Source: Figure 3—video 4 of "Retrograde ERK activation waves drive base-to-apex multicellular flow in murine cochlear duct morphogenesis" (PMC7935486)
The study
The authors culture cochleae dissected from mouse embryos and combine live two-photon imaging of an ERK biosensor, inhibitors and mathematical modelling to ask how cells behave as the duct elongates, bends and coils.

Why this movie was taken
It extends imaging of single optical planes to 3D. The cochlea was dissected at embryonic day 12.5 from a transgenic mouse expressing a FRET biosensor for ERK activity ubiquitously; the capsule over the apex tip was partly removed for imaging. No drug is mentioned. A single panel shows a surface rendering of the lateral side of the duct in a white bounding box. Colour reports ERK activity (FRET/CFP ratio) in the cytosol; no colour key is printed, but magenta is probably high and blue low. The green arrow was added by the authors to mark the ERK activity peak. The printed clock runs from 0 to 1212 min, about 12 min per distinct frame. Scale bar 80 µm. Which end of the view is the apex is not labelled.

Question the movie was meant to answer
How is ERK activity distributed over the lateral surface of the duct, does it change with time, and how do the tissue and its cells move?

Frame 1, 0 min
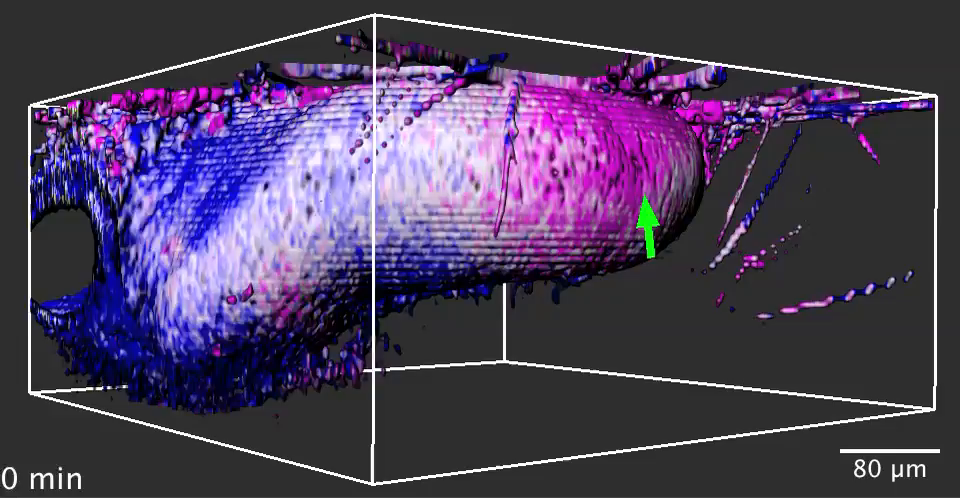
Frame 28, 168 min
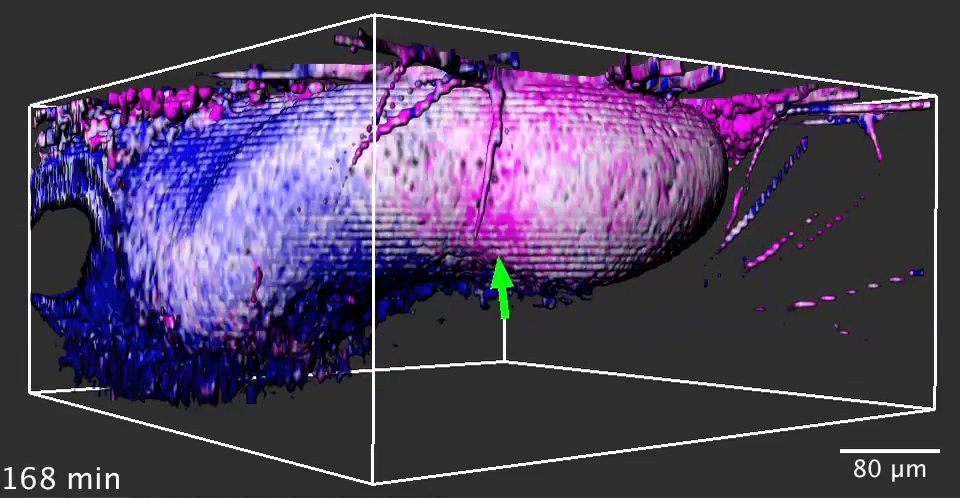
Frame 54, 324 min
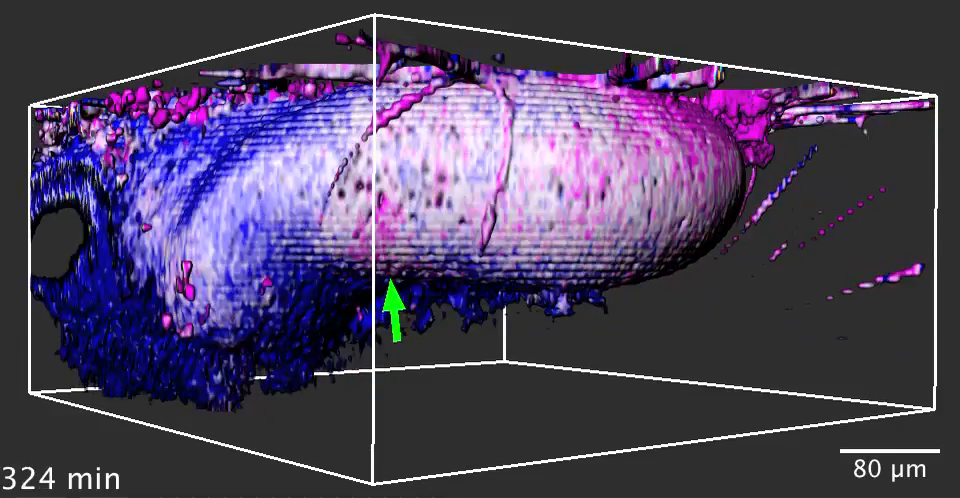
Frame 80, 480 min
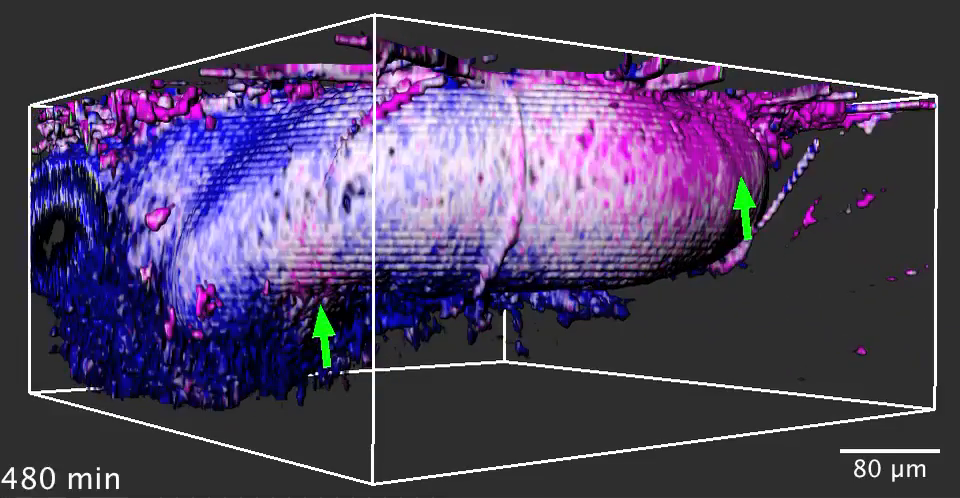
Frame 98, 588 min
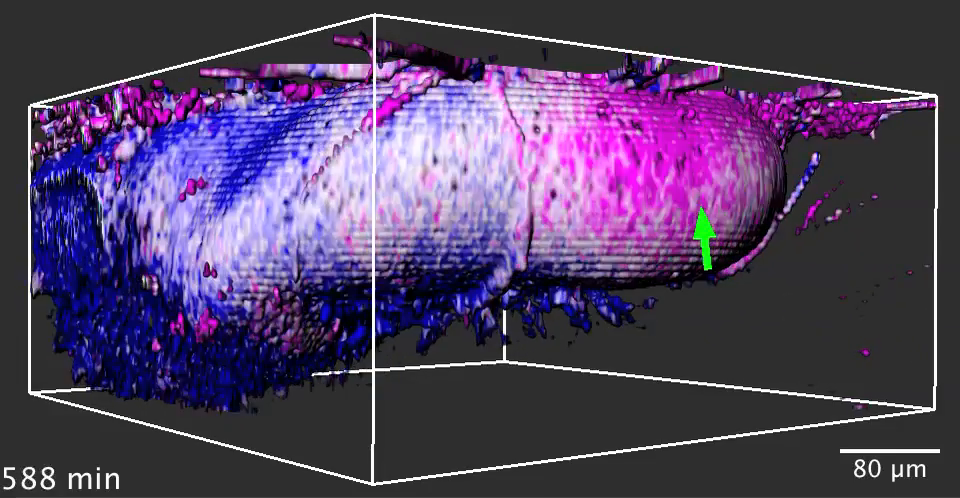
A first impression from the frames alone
Epithelial surface features move tipward while the ERK wave moves baseward. Seen: trackable dark pits in active zones drift tipward (notes: about 5-10 µm/h, sometimes faster) and the tip edge advances, while ERK peaks go the other way at about 20-40 µm/h. Pits in low-activity areas show little net drift. Inference: the signal is relayed through cells instead of being carried by them, and ERK activity may bias migration against the wave, as is known in wounded MDCK sheets. This would link signalling to duct extension without relying on division alone.

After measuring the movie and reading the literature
Cochlear cells flow tipward against ERK signal waves
As the embryonic mouse cochlea grows, waves of a growth signal travel from its tip towards its base while the cells in the active zone drift the opposite way, towards the tip; this is real, and it is the paper's own main result.

The lateral wall of the embryonic cochlear duct carries pulses of ERK activity. In this movie both full waves cross the surface from tip to base at about 28-33 um/h, while the tip edge advances about 7 um/h. The question is whether cells go with the wave or against it.

Where ERK is high, they go against it. I linked surface pits into 123 traces; shuffled time gives 7 and 11, and reversing time flips their direction. In the most active class 18 of 25 traces move tipward and 3 baseward, median 8.2 um/h. In the least active class 18 of 48 move tipward, 11 baseward and 19 stand still, median zero. One small middle class (12 traces) shows no preference. The first reader's speeds and contrast therefore hold.

What does not hold firmly is timing within this movie. Traces just after the peak are mostly tipward (12 of 14) and those before it are mixed (16 of 32), but an earlier correlogram gave the reverse order, and it and other trackers were inconsistent. The optical-section movie, probably of the same cochlea, is cleaner: 88% of lateral vectors point apexward, and flow leads ERK in 26 of 29 position bins, with 3 near the tip the other way. Apexward flow is also present before drug in 2 further samples, stops in the one blebbistatin movie although ERK is high everywhere, and fades late in the one cyclopamine movie.

So it is shown that the wave is not carried by the cells. That ERK biases migration is not tested by this movie; it rests on the authors' MEK and FGFR inhibitors, which slow flow by 42% and 48% and shorten the duct. Flow leading ERK and the blebbistatin result argue against one-way control by ERK and fit the authors' feedback loop. Whole-sample drift is unlikely because motion differs by place and ERK level, though a slow common component remains possible. My first argument from a strand on the surface failed its test, with only three neighbouring traces.

None of this is new. It is the title of the source paper, which states the opposed motion with reference to this exact video and plots it in Fig 3 and its supplement. The MDCK parallel is discussed there and stated in PMC7892579. The only remainder is the strand's back-and-forth shift: one structure, two cycles, identity unknown. I score the finding low because it is already the paper's main result.

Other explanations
1. Drift or rotation of the whole sample: against, velocity in video 2 is banded in space at any one time and in the main movie quiet-zone traces have median 0 while active ones have 8.2 um/h. A slow common component is not excluded (medial tissue 4.7 um/h in video 2). The strand-versus-neighbour test, which I earlier used against drift, has only 3 nearby traces at 10-15 h (2 tipward, 1 baseward), so it is not used. About 4% as full cause. 2. Rendering artefact: z banding damages vertical motion and several trackers, but flow exists in unrendered sections and traces vanish on shuffling. About 2%. 3. Pits as a phase pattern of ERK, not cells: such a pattern should travel with the wave, baseward; traces go tipward. About 3%. 4. Push from proliferation at the base as main driver of flow: for, late loss of flow in cyclopamine, which the paper ascribes to lost cell supply; against, prompt arrest by blebbistatin. About 25%; it can coexist with ERK.

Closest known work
PMC7935486 (opened, source): same movie, same finding, same interpretation; nothing of the first reader's claim is left as new. PMC7892579 (opened, Sci Rep 2021): in wounded MDCK sheets cells move opposite to ERK waves, with a model; flat culture, not a duct. PMC8548211 (opened, 2021): leader-to-follower ERK waves in MDCK need EGFR ligands; different system and trigger. PMC8652271 (not opened, search opening only): nuclear behaviour in the bending cochlear epithelium.

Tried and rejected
Nearest-neighbour tracking (10), patch correlation (14), 2-D detection correlogram (20), block shear scan (22), lag correlogram by ERK and phase (24): noisy or internally inconsistent; replaced by the counted traces of a check. First video-2 summary crashed (23), redone in 25. Withdrawn from my first version: that pits are faster than the reader said; that this movie shows the fast zone ahead of the peak; that the strand rules out drift.

